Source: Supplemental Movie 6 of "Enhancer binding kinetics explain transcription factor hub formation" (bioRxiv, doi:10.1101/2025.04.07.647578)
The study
The authors use lattice light-sheet imaging of living blastoderm-stage Drosophila embryos to study local accumulations (hubs) of the transcription factor Dorsal at genes being transcribed, and test how they relate to enhancer sequence and transcription.

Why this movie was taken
It is an example of their 3D tracking of a transcription site. One cropped nucleus carries a sog-MS2 reporter (probably the transgenic one, in nuclear cycle 14; neither is stated for this movie). Gray is MCP-mCherry, which is present in the nucleus and binds MS2 stem loops in nascent RNA; Dorsal is not shown. The cytoplasm has been set to zero. Left: top-down (X-Y) view, scale bar 2 µm; right: side (Y-Z) view, scale bar 5 µm. A circle marks the tracked site (the caption says pink; it is teal in the first and last frames). In the authors' method, positions are interpolated when no spot is visible. Stacks are about 9.6 s apart; the clock runs from 0.00 to 34.83 min.

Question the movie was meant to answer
Can the sog transcription site be followed in 3D in one nucleus, and how do its position and MCP signal behave over time?

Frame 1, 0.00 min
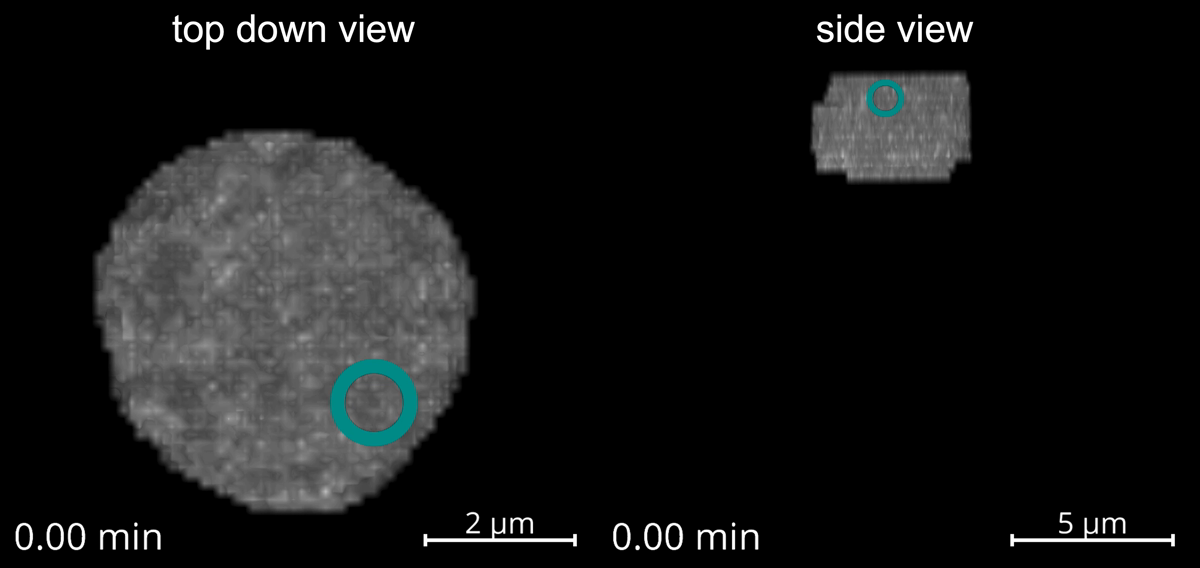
This nucleus belongs to a blastoderm *Drosophila* embryo, where Toll signalling on the ventral side drives the NF-κB-family factor Dorsal into nuclei in a graded way. From other work, Dorsal and the pioneer factor Zelda act on *sog* enhancers to switch the gene on in a broad lateral domain, the future neuroectoderm. Here the *sog* reporter carries MS2 repeats. As polymerases transcribe them, the RNA stem loops bind MCP-mCherry, so an active locus should gather MCP into a spot above the free nuclear pool, with brightness roughly tracking the number of tagged nascent transcripts. The movie tests whether that site can be followed in 3D as the chromatin and nucleus move; Dorsal itself is not shown.

At the start, the reporter shows no detectable transcription. MCP fills the nucleoplasm with a fine, uneven grain, and the circled site is no brighter than its surroundings, so its position is probably supplied by the tracking rather than by a spot. The nucleus is round from above, about 5 µm across, but only about 3.3 µm tall. That squat shape would fit early interphase, before the elongation known in cycle 14, with the locus probably still silent or only just beginning to fire after mitosis.

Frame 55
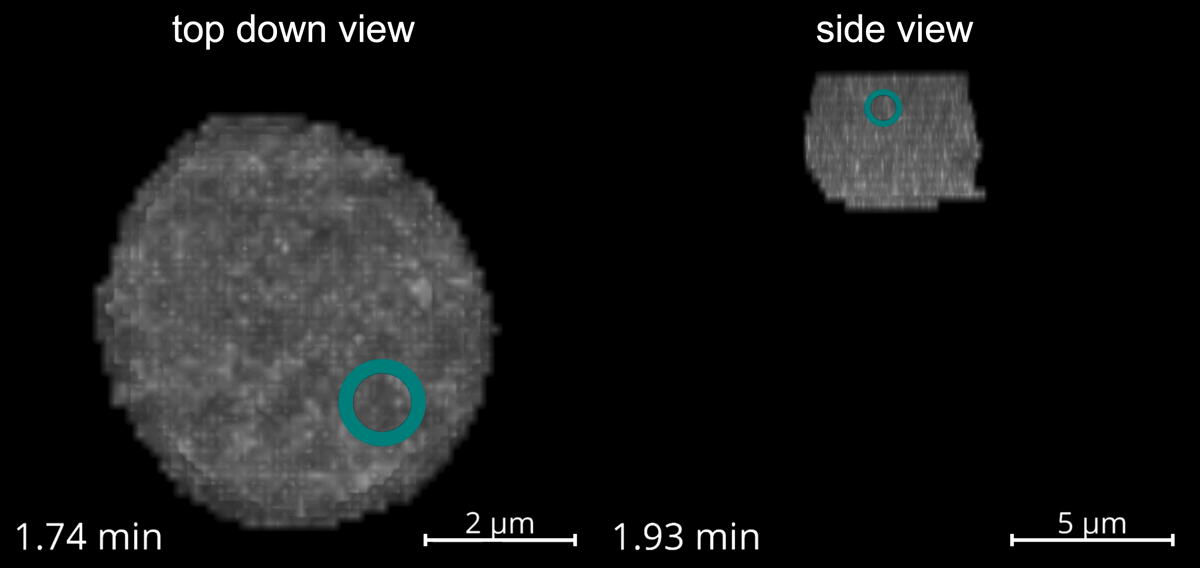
The *sog* reporter remains without detectable transcription through the first two minutes. MCP stays dispersed in the nucleoplasm, and the tracked site is no brighter, at times slightly darker, than its surroundings. A small bright patch near the opposite nuclear edge appears only now and lies away from the tracked site, so it does not yet count as transcription. If this is early interphase, the locus is probably still regaining bound activators and polymerase. Even after initiation, several polymerases must copy the MS2 repeats before a spot rises above free MCP, so weak firing cannot be excluded.

The assigned position shifts only about 0.1 µm laterally and 0.3 µm deeper; without a spot this cannot be read as chromatin motion. The nucleus measures slightly larger, but its outline fluctuates as much between stacks, so growth is unproven. The first note leaned too heavily on the squat shape: the constantly flat top suggests the imaged volume cuts the nucleus off there.

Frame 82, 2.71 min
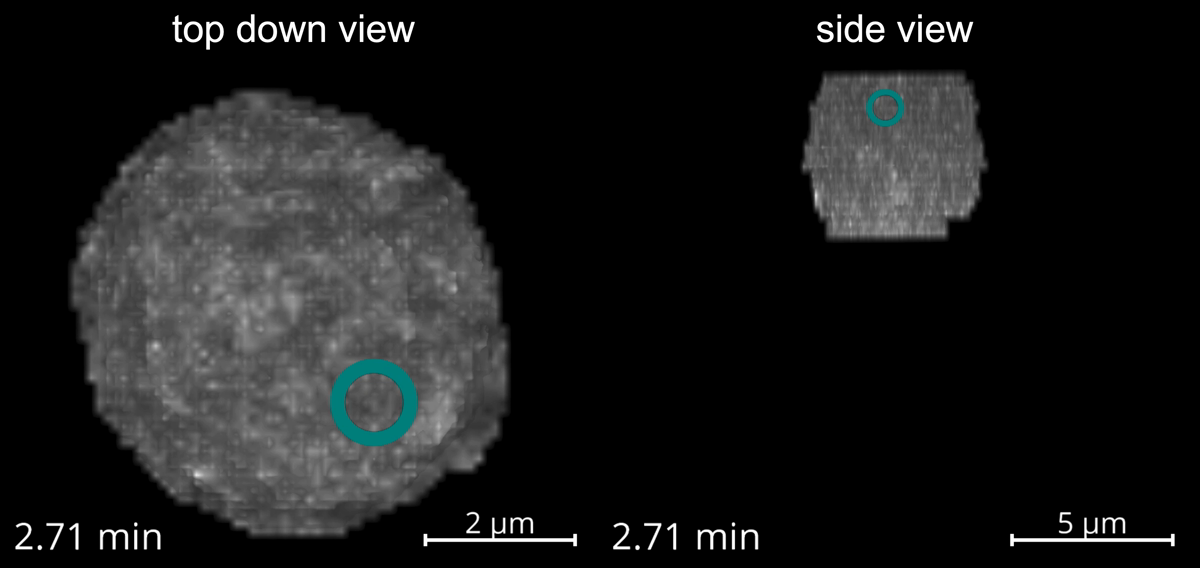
The nucleus is probably still enlarging as it rebuilds after mitosis, while the *sog* reporter shows no detectable transcription. Its visible depth, about 3.3 µm at the start, goes from about 4.2 to 5.1 µm here, with one brief reversal. That sustained trend now favours the growth I called unproven, probably driven by protein import and chromatin decompaction, possibly with early elongation. All the gain is at the deep side, because the other face stays cut flat, so the nucleus sinking further into the imaged volume could look similar. The wider outline from above appears only in the last stack and needs confirming.

At the tracked site, MCP is no brighter than the surrounding nucleoplasm, apart from faint grains that do not last. The earlier edge patch is gone by the next stack, and later patches, including one just outside the circle, form elsewhere. This argues for transient unevenness in the MCP pool rather than a firing locus. Initiation too weak to detect remains possible.

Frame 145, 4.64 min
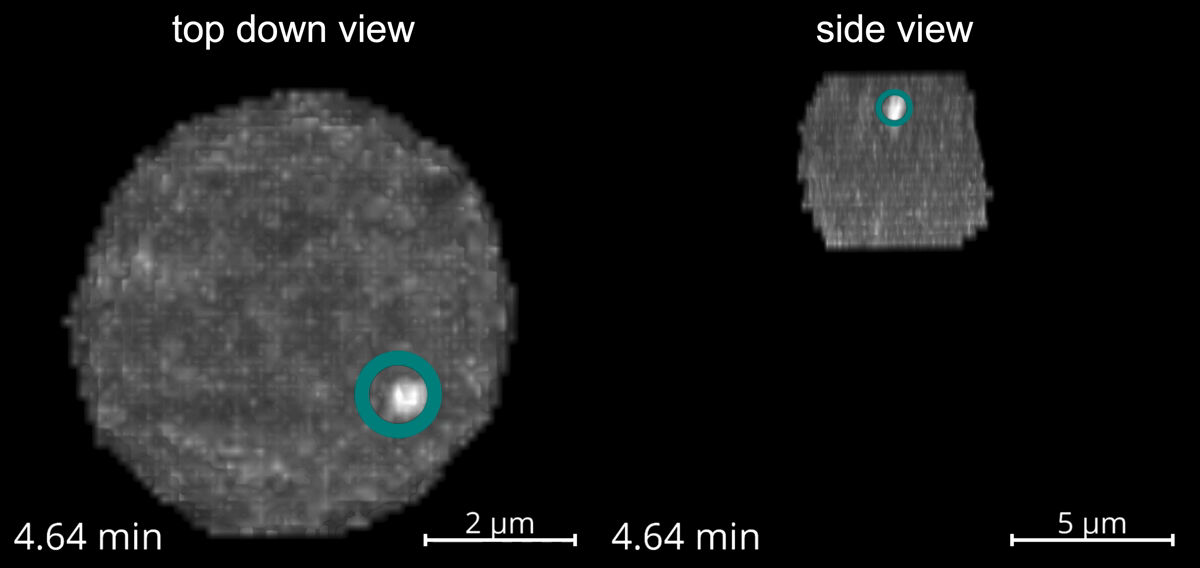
The *sog* reporter has now switched on detectably. Its nascent RNAs gather MCP-mCherry into a spot far above the free nuclear pool at the tracked site in both views. The site held only a faint grain at its margin at 4.26 min; a compact spot about 0.3 µm wide, with a saturated core, is there at 4.45 min and is about 0.4 µm wide by 4.64 min. A rise within one or two stacks (about 12–23 seconds) probably reflects several polymerases released close together, a burst, rather than a single transcript. Dorsal and Zelda may be driving it, but this movie cannot show that.

The spot sits about 0.4 µm laterally from a patch outside the circle at 2.71–2.90 min. At 2.90 min that patch was compact and brighter than anything else in the top view, and it was gone by 3.29 min; a weaker patch inside the circle at 3.10 min was no brighter than the unevenness elsewhere. I dismissed the first patch too firmly: it could have been a brief first firing, though its depth is unclear.

The nucleus is about 5.9 µm wide in the last few stacks, and its visible depth is about 5.5 µm, strengthening the case for growth.

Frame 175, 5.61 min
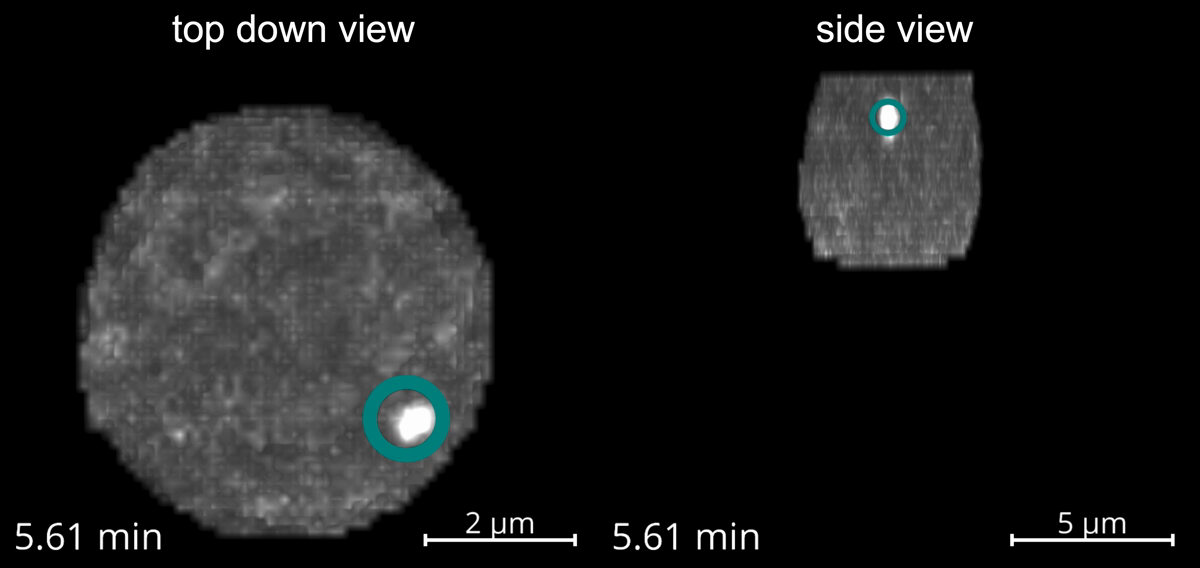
The *sog* reporter stays on through this whole minute, and new polymerases are probably still entering the gene faster than finished transcripts leave it. The MCP spot is present in every stack. It dims slightly at 4.84 min, is clearly brighter by 5.03 and 5.22 min, narrows at 5.42 min, and is largest at 5.61 min. Its centre now looks saturated, so the true rise may be larger. The dips are small and could be uneven loading or measurement noise, but the persistence rules out an isolated flash of MCP.

With a real spot to follow, locus motion can be read. The site shifts by about 0.2–0.4 µm between stacks, largely back and forth, as expected for tethered chromatin plus some nuclear drift. That range makes the earlier patch a more plausible first firing, without proving it.

The nucleus is now about 6 µm deep in view but narrower, about 5.5 µm, suggesting elongation more than overall growth; the narrowing is clear only in the last stack.

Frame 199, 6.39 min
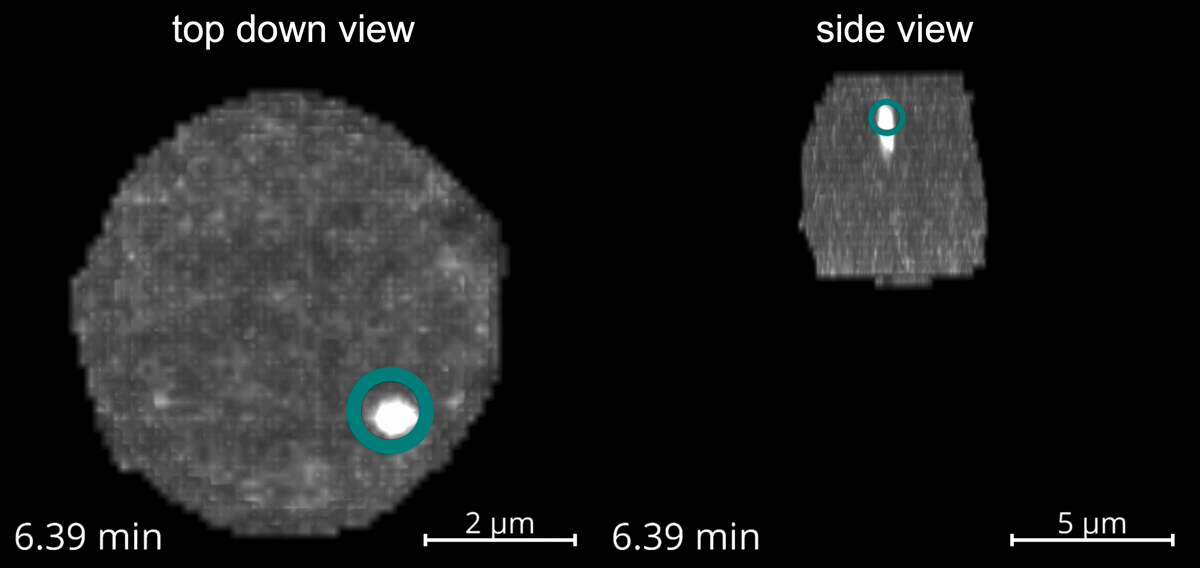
The *sog* reporter keeps loading polymerases, so nascent RNA is probably still building up about two minutes after its first clear spot. MCP accumulation does not rise smoothly. The spot shrinks at 5.80 min, recovers at 6.00 min, and is broadest at 6.19–6.39 min, a little over 0.5 µm across. Polymerases in fly embryos copy only about 1.7 kb per minute [PMC8162642], or roughly 0.3 kb between stacks, so a dip that is fully reversed in one stack is faster than most changes in RNA load. The site moving partly out of the displayed plane, or measurement noise, explains it better than a gap in initiation. With the centre saturated, the wider spot mainly means more MCP, not a larger locus. Its tail in depth is probably axial blur of a brighter source.

The locus moves about 0.4 µm inward from the nuclear edge between 5.80 and 6.19 min, then partly back, still looking like confined chromatin motion. A bright patch on the opposite edge at 5.80 min is gone by 6.00 min, unlike the persistent site.

The nucleus is again about 5.8 µm wide, so the narrowing I read as elongation was fluctuation. Its visible depth still increases, to about 6.4 µm, favouring overall growth.

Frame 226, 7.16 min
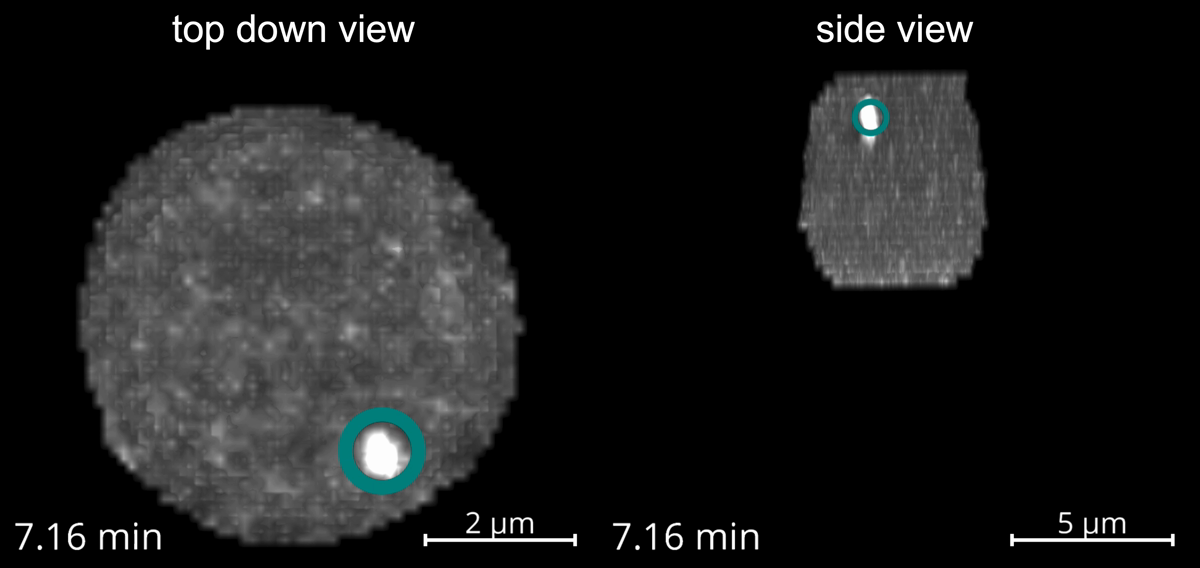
The *sog* reporter has probably moved from its initial rise into sustained transcription, with polymerases entering about as fast as finished transcripts leave. MCP fills the tracked site in every stack, and the spot changes shape without clearly gaining or losing size: it is broad through 6.97 min, then slightly narrower with a shorter deep tail at 7.16 min. That last change is within the earlier flicker, so it is not yet a fall in initiation, and saturation could hide moderate changes in nascent RNA.

The locus moves inward by about 0.4–0.5 µm between 6.58 and 6.77 min, then returns toward the periphery by 7.16 min. Allowing for nuclear drift, it ends about 0.4 µm from its earlier position but at nearly the same distance from the nuclear centre. Confined chromatin motion fits, perhaps with slight nuclear rotation.

Nuclear growth may be slowing: visible depth reaches about 6.7 µm at 6.77 min and then holds, while width stays near 5.9 µm.

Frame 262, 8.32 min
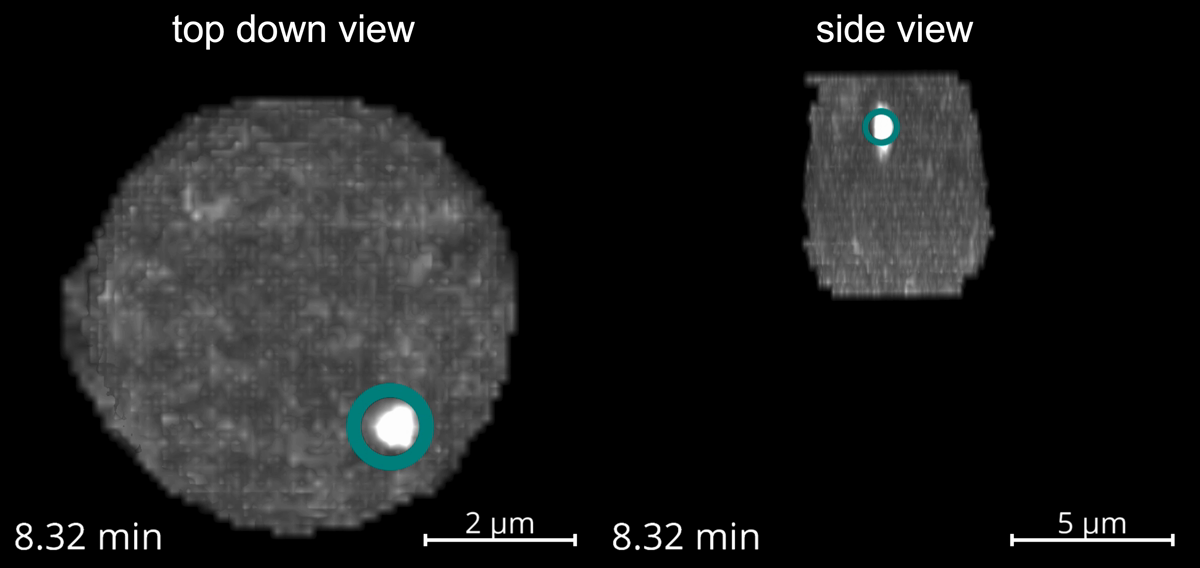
The *sog* reporter holds a sustained active state, with new polymerases probably still replacing those that finish, almost four minutes after the first clear spot. The slight narrowing at 7.16 min reverses by the next stack, so it was not the start of a shutdown. The MCP spot then stays about 0.6 µm across through 8.32 min, as broad as at any earlier time, with only shape flicker and no gap. Its saturated centre still hides moderate changes in nascent RNA.

The locus remains in the nuclear periphery, roughly 1.9–2.2 µm laterally from the nuclear centre. It shifts little until 7.93 min, then moves about 0.3–0.4 µm per stack and settles about 0.3 µm deeper. Confined chromatin motion plus nuclear drift still fits. The tracking keeps hold of it, although the spot often sits slightly off the circle's centre.

Visible nuclear depth takes one more small step, to about 7.0 µm by 7.35 min, then holds for a minute with width near 6 µm, supporting slowing growth.

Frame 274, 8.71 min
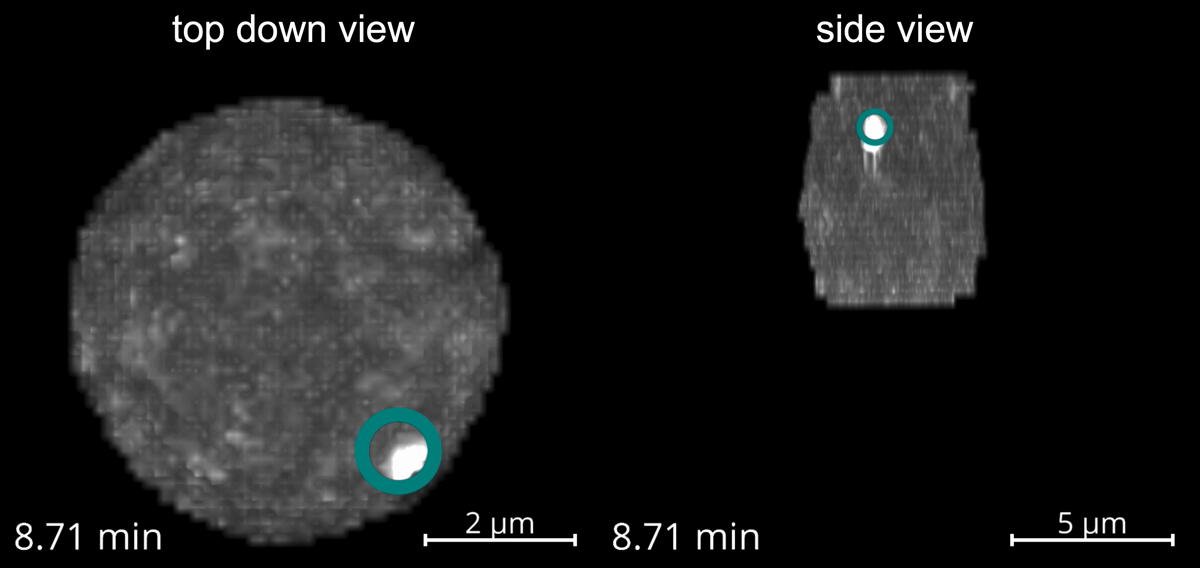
The *sog* reporter stays on, with polymerases probably still being replaced as they finish, while its locus moves closer to the nuclear edge. The MCP spot goes from about 2.0 to 2.4 µm laterally from the nuclear centre, in a nucleus about 2.9 µm in radius. Most of that shift, about 0.4 µm, comes in the first stack, a step no larger than earlier ones. Confined chromatin motion therefore still fits, and nothing shows that the locus is tethered to the envelope. Because transcription persists, this peripheral position is at least compatible with activity.

At 8.71 min the spot is off-centre and its edge reaches the ring, so its lateral size cannot be judged. In depth it gains a broader, two-pronged tail. Two replicated sister copies could give a split signal, but in one stack, below a saturated source, uneven axial blur is likelier.

Visible nuclear depth edges to about 7.2 µm only in the last stack, so renewed growth is unproven.

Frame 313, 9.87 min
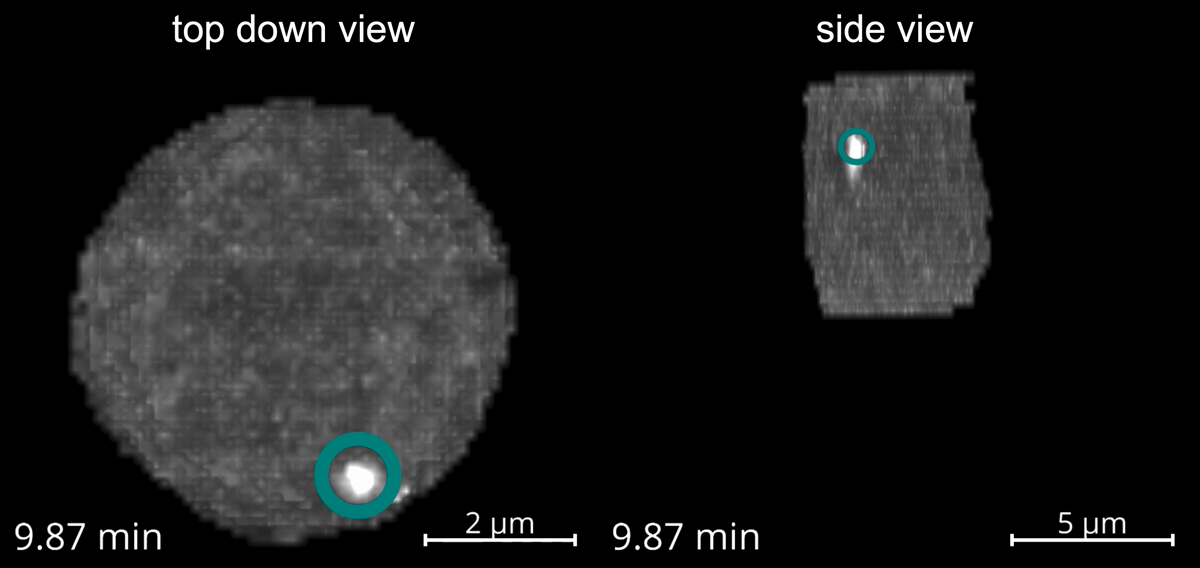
The *sog* reporter stays active past the five-minute mark after its first clear spot, with nascent RNA probably high until a possible dip at the end. The MCP spot is broad, about 0.6 µm, at 8.90–9.29 min, turns irregular at 9.48–9.67 min, and narrows to about 0.4 µm inside a dimmer halo by 9.87 min. Fewer polymerases may be entering, but one narrow stack is within earlier flicker.

A second bright patch appears just outside the circle at 9.67 min and remains, smaller, at nearly the same place on the nuclear edge at 9.87 min. Meanwhile the tracked spot moves about 0.6 µm along the periphery, its largest recent step. Replicated sister copies could be separating, which reopens the idea I set aside at 8.71 min, though the split tail itself faded. Signal from part of one extended locus, or unrelated MCP at the edge, is also possible.

Visible nuclear depth reaches about 7.5 µm at 9.29 min and roughly holds, supporting slight further growth.

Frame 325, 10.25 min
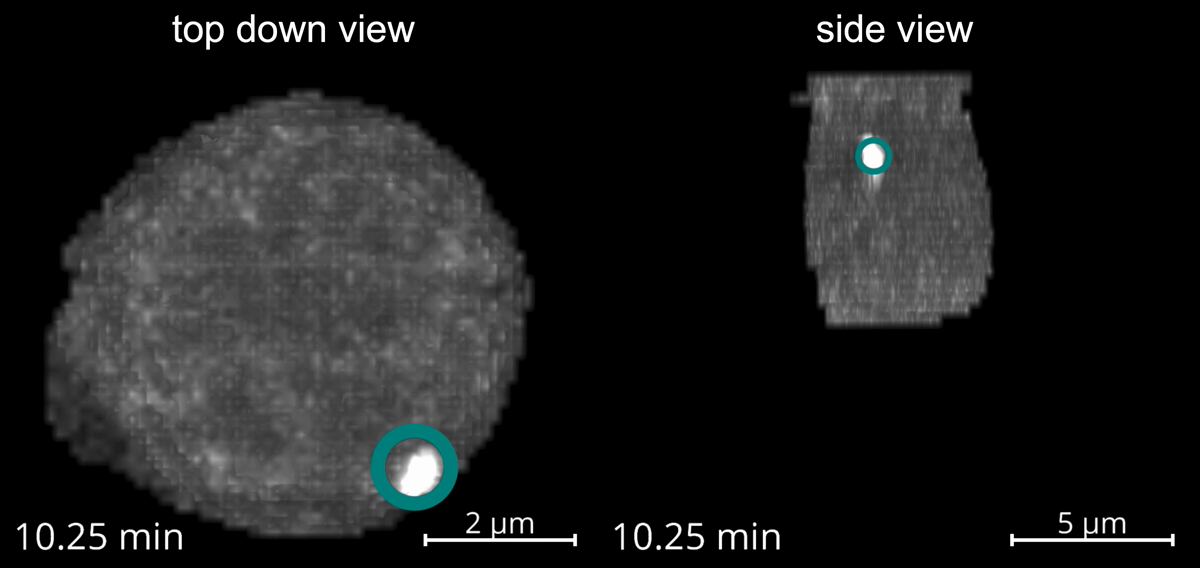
The *sog* reporter recovers rather than shutting down: polymerases are probably loading strongly again, so the narrow spot at 9.87 min was a short dip or flicker. MCP forms an irregular spot at 10.06 min and by 10.25 min fills a larger, saturated streak at least 0.7 µm long, reaching the ring.

The locus also jumps about 0.8 µm along the nuclear periphery in the first stack, its largest step yet, toward where the extra edge patch lay. It then barely moves laterally but settles about 0.3 µm deeper. No spot remains at the old position, so a tracking switch between two lasting spots is unlikely. The edge patch is no longer separate. It may have merged with the spot, lie under the ring or have faded; closely spaced sister copies could give the elongated shape, but so could motion during the scan.

The new side lobe is dimmer than nucleoplasm, so it is probably a masking error, not growth. The deeper outline, about 7.9 µm, appears only in this last stack.

